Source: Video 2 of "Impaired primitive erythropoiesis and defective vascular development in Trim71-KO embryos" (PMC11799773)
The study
The authors compare mouse embryos lacking the RNA-binding protein Trim71 in all cells (Trim71-KO) with wild-type littermates between E7.5 and E10.5, looking at body form, blood cells, blood vessels and the heart.

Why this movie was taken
It is one of three videos of E10.5 embryos recorded during dissection to examine heart activity; the others show a wild-type and another Trim71-KO embryo. This one shows a single whole Trim71-KO embryo, dissected in PBS and filmed in colour by light microscopy on an Olympus SZX10 stereomicroscope. There is a single panel and no fluorescent marker or stain is described; the colours are those of the tissue under the microscope lighting. No structure is labelled in the frames. The printed scale bar reads only "100 pixel", so physical size is unknown. There is no printed clock and the frame interval is not stated; about half of the 605 frames are duplicates.

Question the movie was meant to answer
Is there any heart contraction in this embryo during the recording, and if so, how often?

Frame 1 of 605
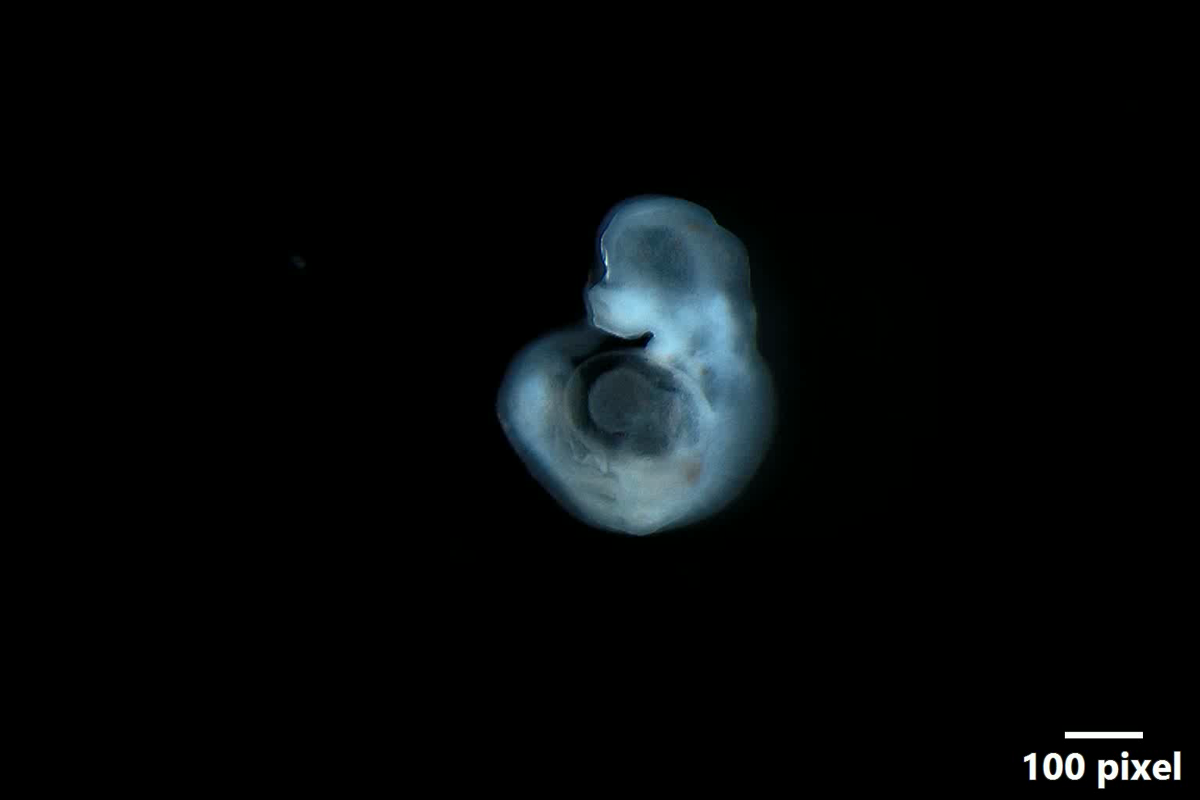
This Trim71-KO embryo, dissected at E10.5, depends on a heart that at this stage is normally a looped muscular tube dividing into chambers. Pacemaker cells at the venous inflow fire spontaneously, and the excitation spreads through gap junctions to atrium, ventricle and outflow tract, each contracting in turn to drive blood through the embryo and yolk sac. In wild-type embryos at body temperature this happens roughly twice a second, and it continues for some time after dissection, though cooling and PBS, which lacks glucose and usually calcium, slow it.

Here the heart, a pale rounded chamber that is probably the ventricle, lies below the head and pharyngeal arches in a wide clear space bounded by a thin, ballooned membrane. That suggests a pericardium distended with fluid, as occurs when the embryonic circulation fails. The heart holds little visible red blood, and no blood-filled vessels stand out in the head or trunk; haemoglobin colour is confined mainly to a small patch behind the heart, near the inflow and liver region, possibly pooled blood. Poor pumping, too few red cells or blood lost at dissection could each explain this pallor. One frame cannot show whether the heart beats; the test is whether its wall shortens and relaxes, and how often.

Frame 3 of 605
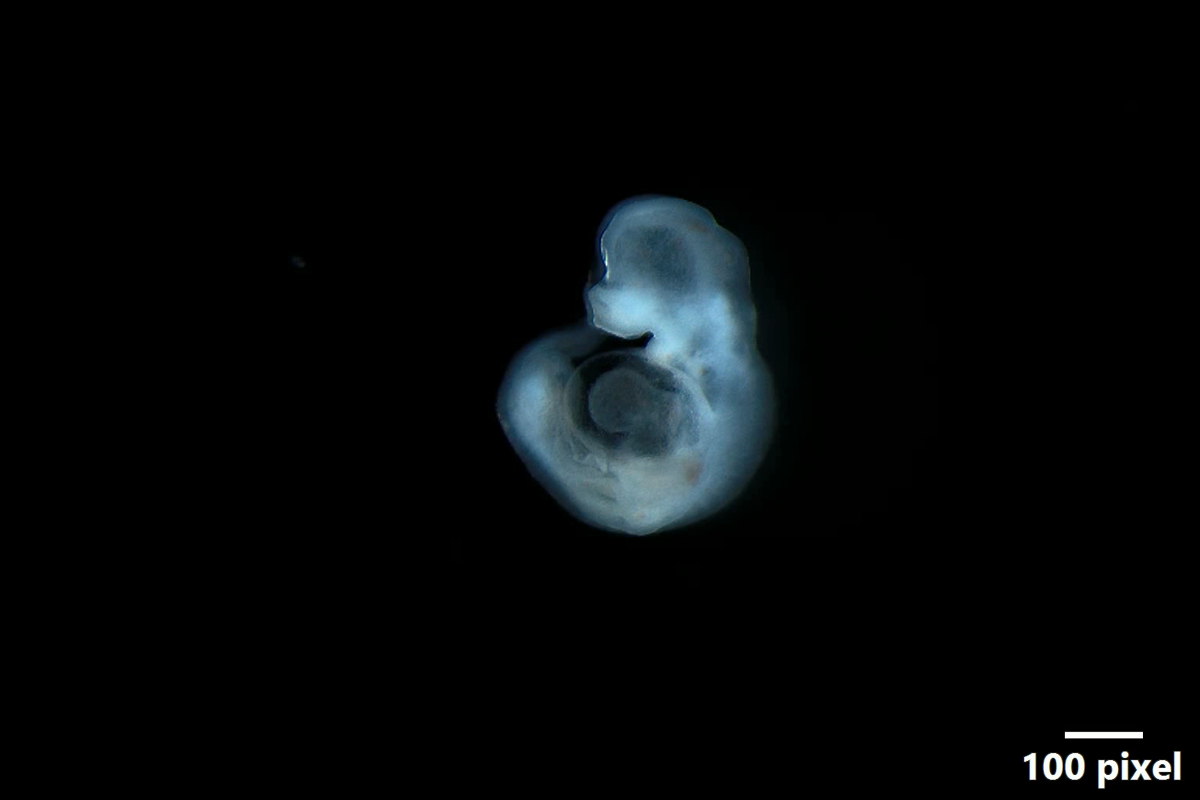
The heart has not visibly contracted over this step: the ventricle-like chamber keeps the same outline and the same clearance from the surrounding pericardial membrane, and the small patch of blood near the inflow and liver region neither shifts nor changes in size. The slightly crisper texture of the tissue is a matter of image compression, not muscle shortening.

This says little yet about whether the heart can beat. With duplicates in the recording, these two frames may be only one real exposure apart, probably a fraction of a second. Even a healthy heart spends part of each cycle relaxed, and one slowed by cooling and PBS would rest for longer between beats. A quiet pause between pacemaker firings and a heart that has stopped altogether would look alike here; only a much longer stretch of stillness could separate them.

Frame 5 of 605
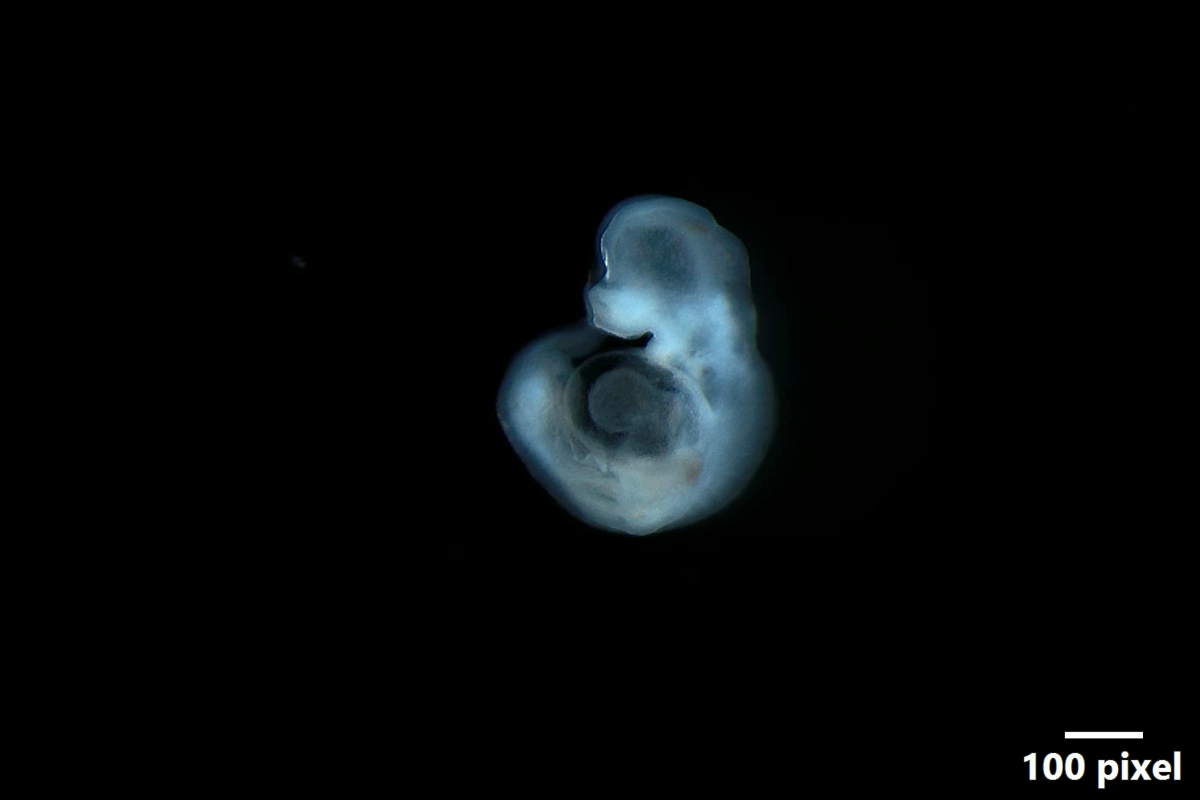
The heart still shows no contraction: the ventricle-like chamber keeps its rounded outline, the groove along its lower edge neither deepens nor opens, and its distance from the pericardial membrane is unchanged. The blood near the inflow and liver region also stays put, so nothing suggests that an atrium hidden behind the ventricle is filling or emptying. Slight differences in the tissue's sharpness affect the whole embryo and do not follow the heart wall.

A beat in this chamber should be easy to see, because the wall is outlined against clear fluid and has room to move inward. Even so, the stretch watched so far probably covers only a few distinct exposures. The muscle could simply be resting between widely spaced pacemaker firings, and these frames do not yet distinguish that from arrest.

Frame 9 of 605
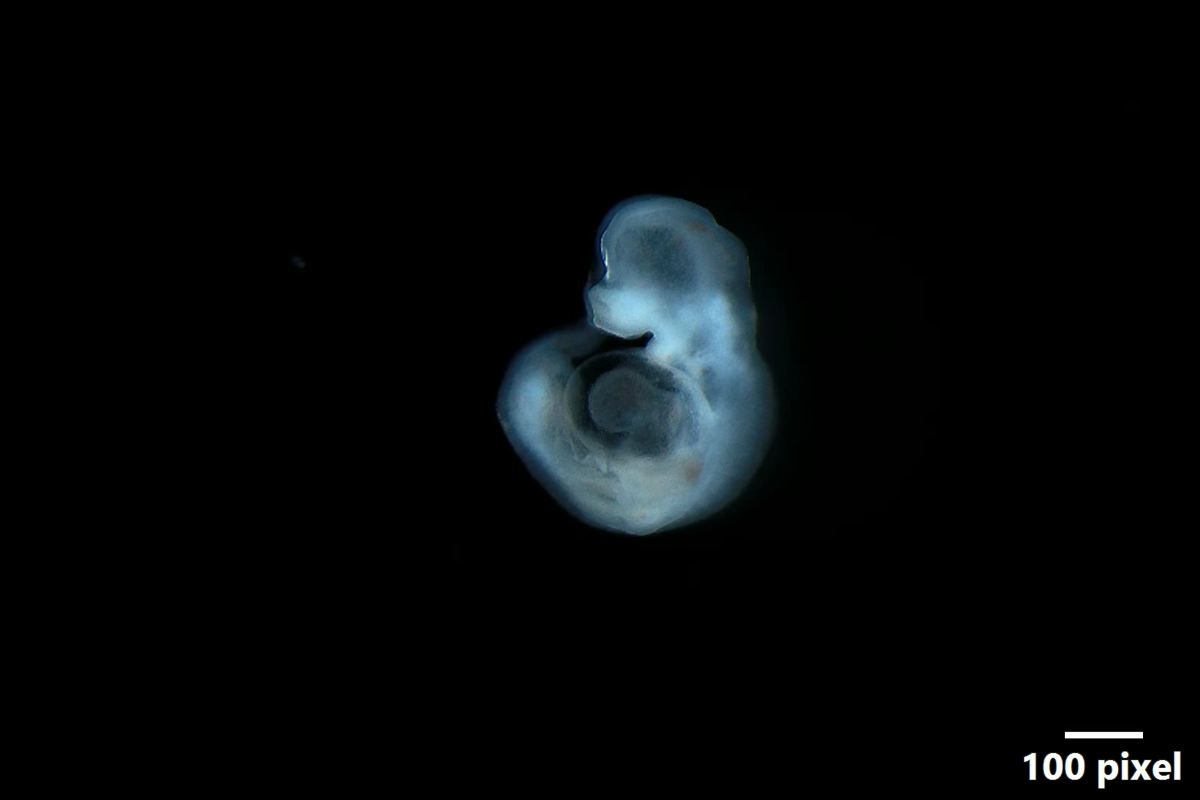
The heart remains still: the ventricle-like chamber keeps the same outline against the pericardial fluid at every step of this interval, and the tissue behind it, where the inflow and atrium should lie, does not twitch. The thin pericardial membrane does not flutter and the blood near the liver region does not shift, so there is no indirect sign of a beat in a part of the heart hidden from view either.

The lack of movement at both the ventricle and the inflow side gives no hint of a conduction block, in which the atrium would keep beating while the ventricle misses beats. It fits either a pacemaker that has not fired during this interval or muscle that is not responding. The interval is still only a few exposures, so a long pause between slow beats remains possible.

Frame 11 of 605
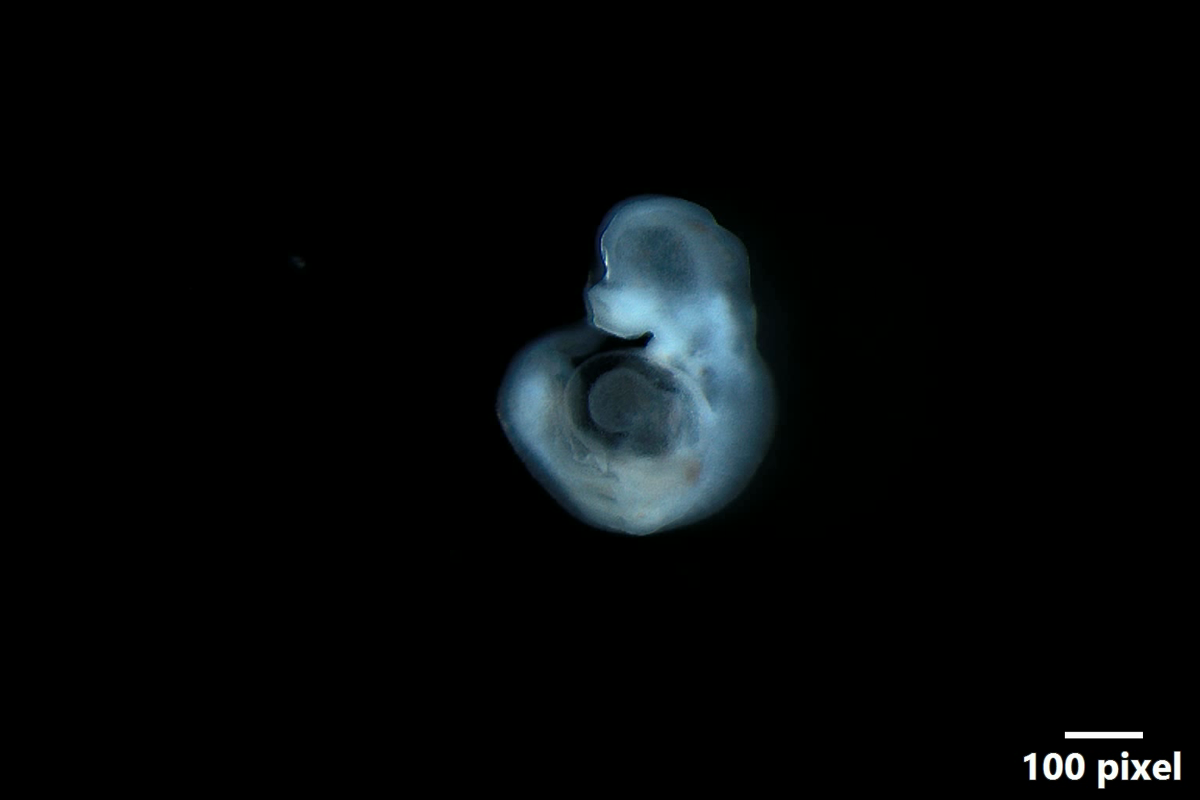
The heart has still not contracted: the ventricle-like chamber keeps its rounded edge, its lower groove and its gap from the pericardial membrane. The blood near the inflow and liver region has not been pushed forward or drawn back. The slight softening of texture across the whole embryo is compression, not muscle movement.

The ventricle also appears to be holding one shape rather than slowly tightening or slackening. That argues against a sluggish contraction or relaxation caught partway through, but stillness alone cannot say whether the muscle is relaxed between beats or has stopped in a fixed state. With so few distinct exposures so far, a heart slowed by cooling and PBS could still be between pacemaker firings, so arrest remains unproven.

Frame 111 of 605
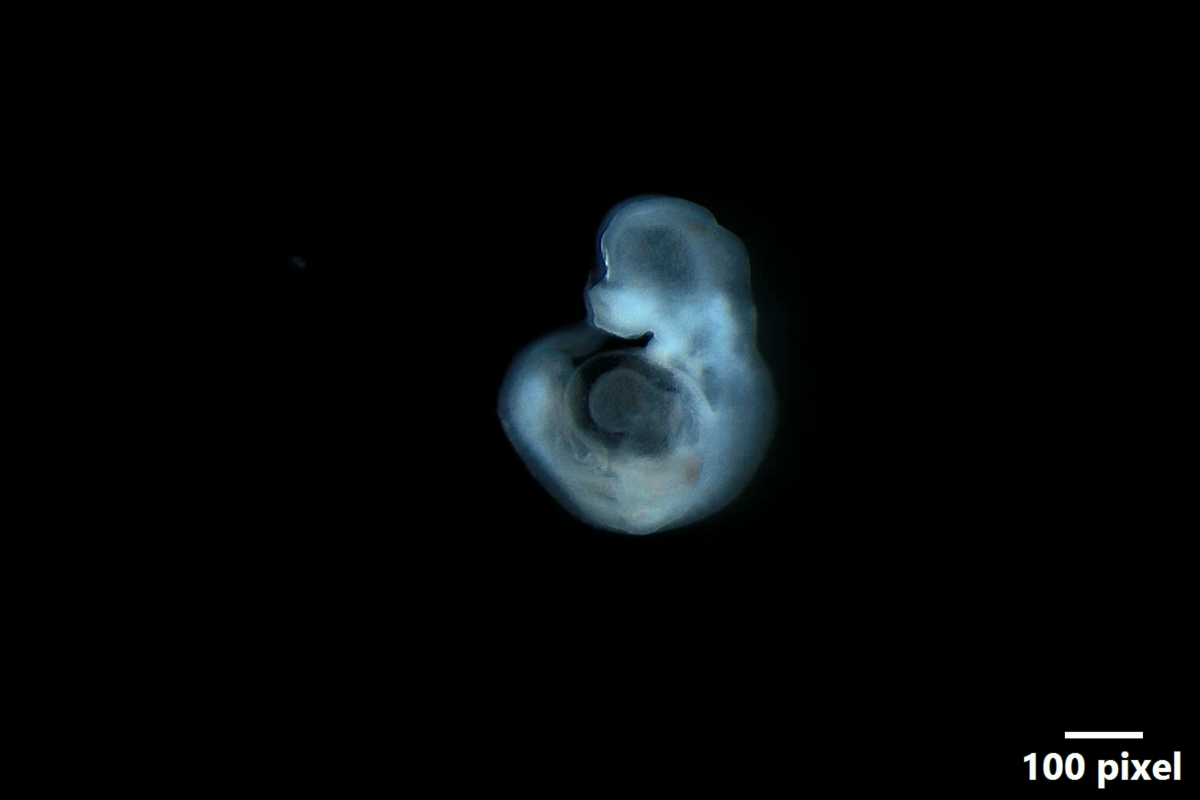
The heart has not contracted in the hundred frames since the last note. The ventricle-like chamber keeps its rounded outline and lower groove in every distinct exposure, and the inflow side shows no twitch of its own. A transient shortening of the ventricle of one to two per cent would have stood out here. The one slight jolt, near frame 57, moves the head as much as the heart, so it is the whole embryo being nudged and not muscle shortening.

The blood near the inflow and liver region has neither spread, cleared nor entered the heart, so nothing is being pumped. The recording now spans more exposures than separate two beats in the wild-type embryo filmed for comparison (about 44). If the two were filmed at similar rates, a near-normal rhythm is already unlikely, though a slow heart could still be between beats. The caudal trunk has begun to creep toward the heart by well under one per cent of the body's width; this one-way settling is too slow and too widespread to be a beat.

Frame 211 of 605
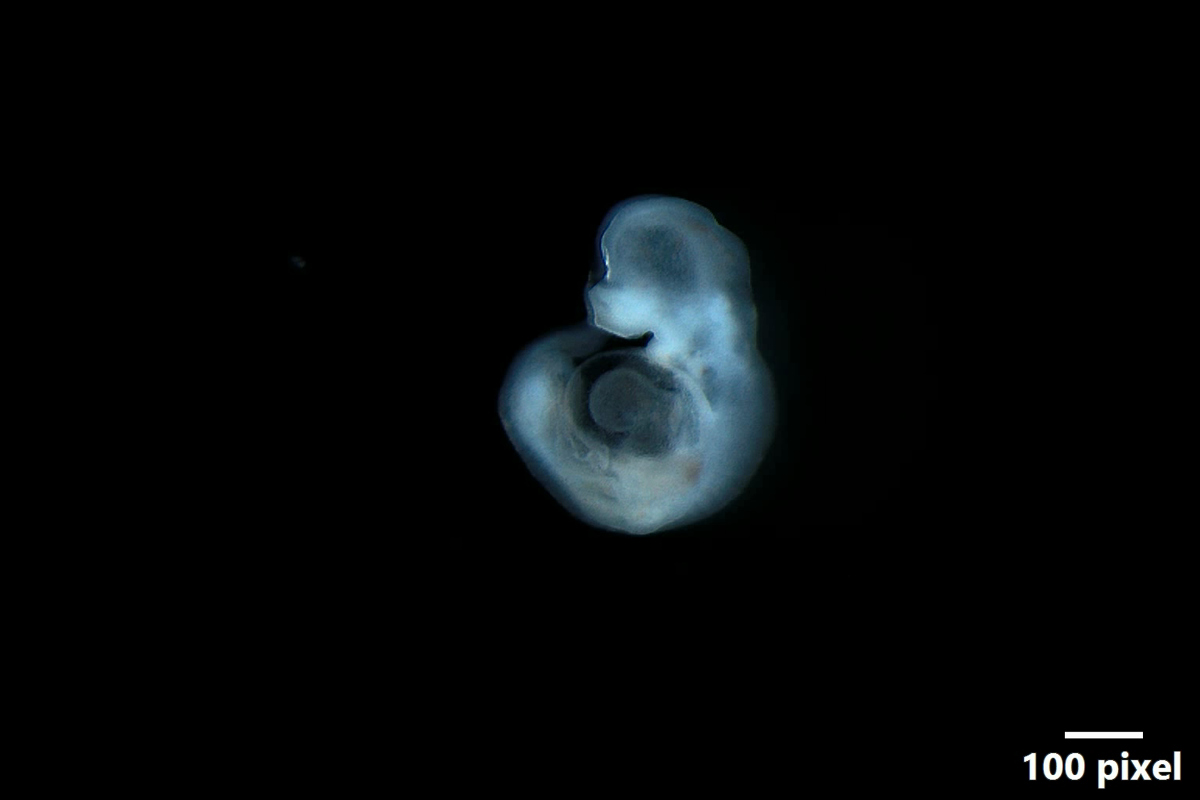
The heart still does not beat: from frame 111 to 211 no exposure shows the ventricle-like chamber shortening and relaxing, and the tissue on its inflow side makes no separate twitch. The blood near the liver region stays in place, as expected when no flow is driven. The exposures so far roughly match the interval between two beats in the other Trim71-KO embryo, which beats slowly. If the filming rates are alike, a heart at that slower rhythm should have beaten about once by now.

What does change is passive. The membrane fold beside the pericardium opens steadily from a tented shape toward a loop, and the curled caudal trunk creeps a little further toward the heart. The ventricle's free edge drifts the same way by about one per cent of the chamber's width. The movement is largest at the tail end, almost nil along the back and never reverses, so the body is probably curling or settling slightly in its dish. That argues against active tightening of the myocardium.

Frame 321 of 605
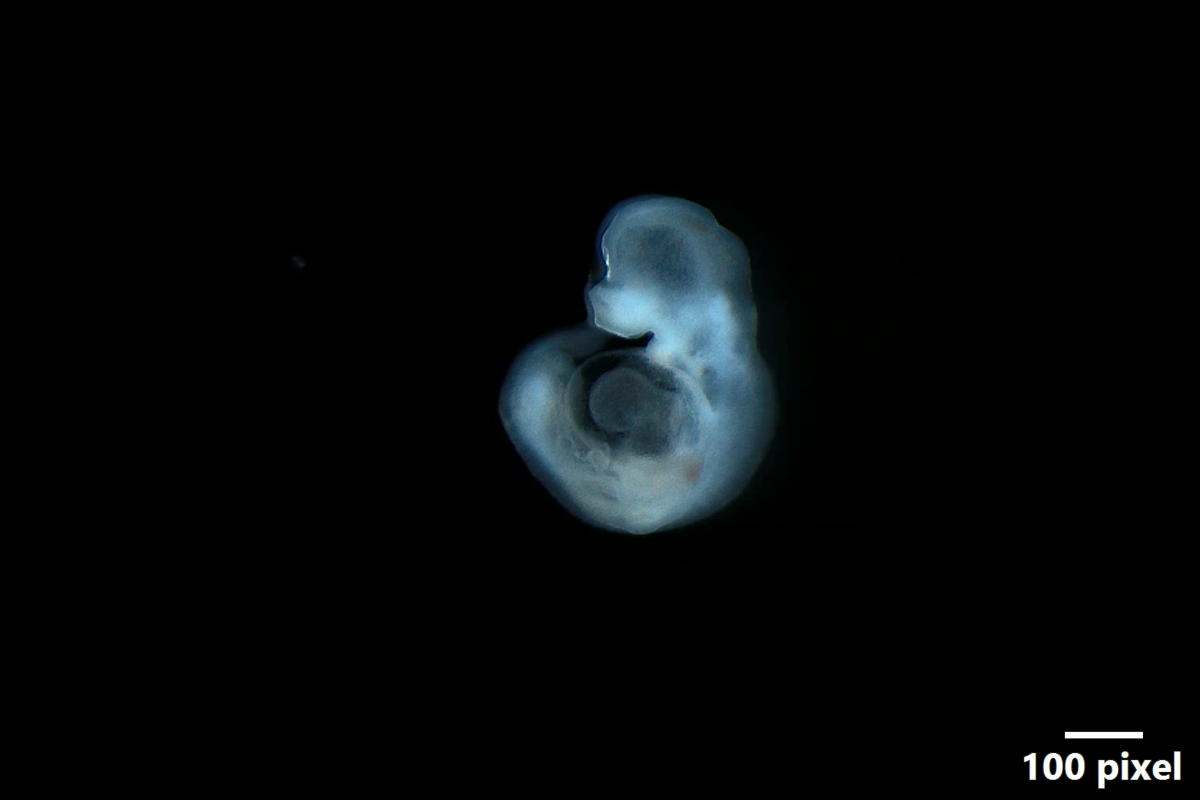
The heart shows no beat in any exposure up to just past the middle of the recording: neither the ventricle-like chamber nor the inflow side shortens and recovers, and the blood near the liver region stays in place. The fold beside the pericardium rounds up further, and its rim moves toward the ventricle by roughly a twentieth of the chamber's width. This is slow and one-way, so it looks like a membrane settling rather than heart muscle pulling on it.

The stillness could arise in pacemaker cells that do not fire, or in muscle that is excited but cannot shorten; the frames cannot separate these. In looped hearts of turned mouse embryos, blocking the release channels of the internal calcium store stops the beat (PMC5059139), and ventricular cells from E9-11 need that release for the calcium oscillations behind contraction (PMC5789715). Failure of the store is therefore as plausible as failure of calcium entry. Calcium-free PBS could weaken either step, but the wild-type embryo filmed during dissection, presumably under the same conditions, beats regularly, so the bath alone is a poor explanation.

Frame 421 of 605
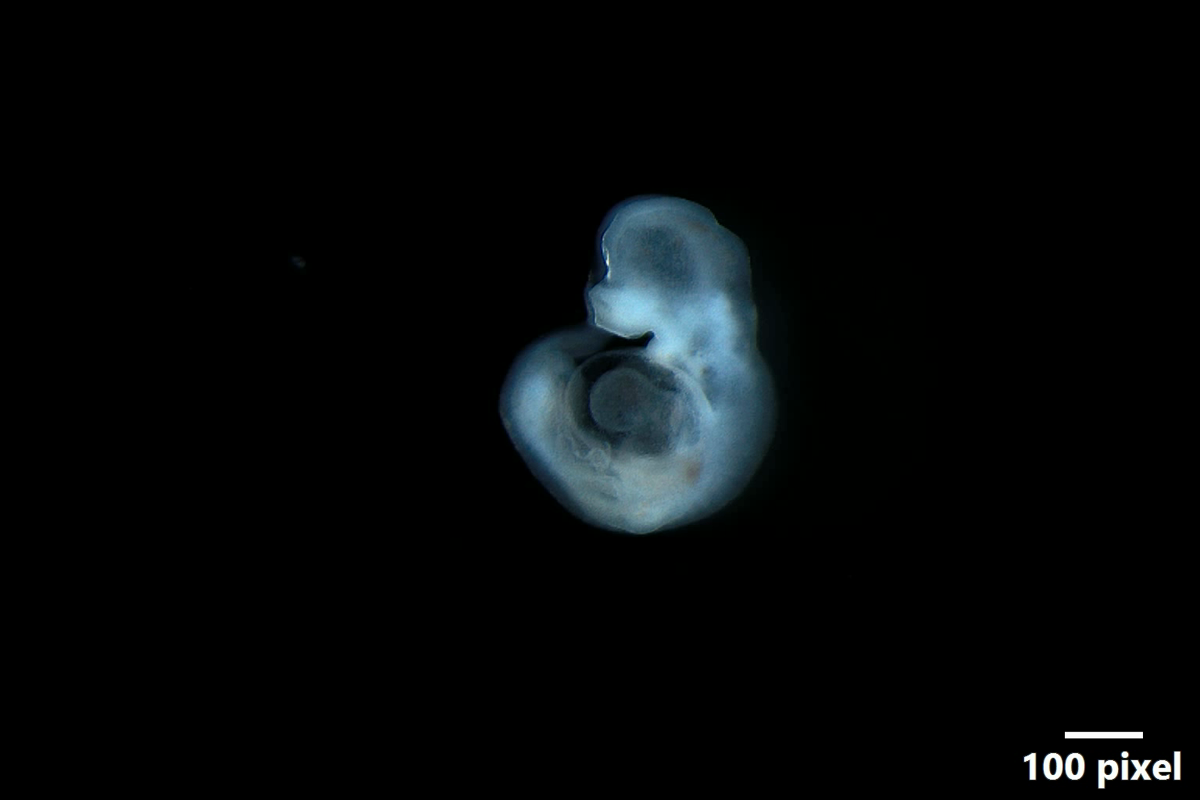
The heart remains without a beat about two-thirds of the way through the recording. No exposure since the last note shows a shortening of the ventricle-like chamber or a separate twitch on the inflow side, and the blood near the liver region does not shift. By now nearly five wild-type beats, or about two at the slow rhythm of the other Trim71-KO embryo, should have passed if filming rates were similar. Arrest is the best reading, with a rhythm slower still as the alternative.

The chamber's free edge has continued to drift slightly toward the back, along with the caudal trunk beside it, while its upper wall has stayed put. Muscle going into contracture as ATP runs out would be expected to draw the whole wall inward; a small one-sided shift shared with neighbouring tissue fits settling of the body better. The resting shape alone cannot show whether the muscle cells are relaxed and excitable or no longer viable.

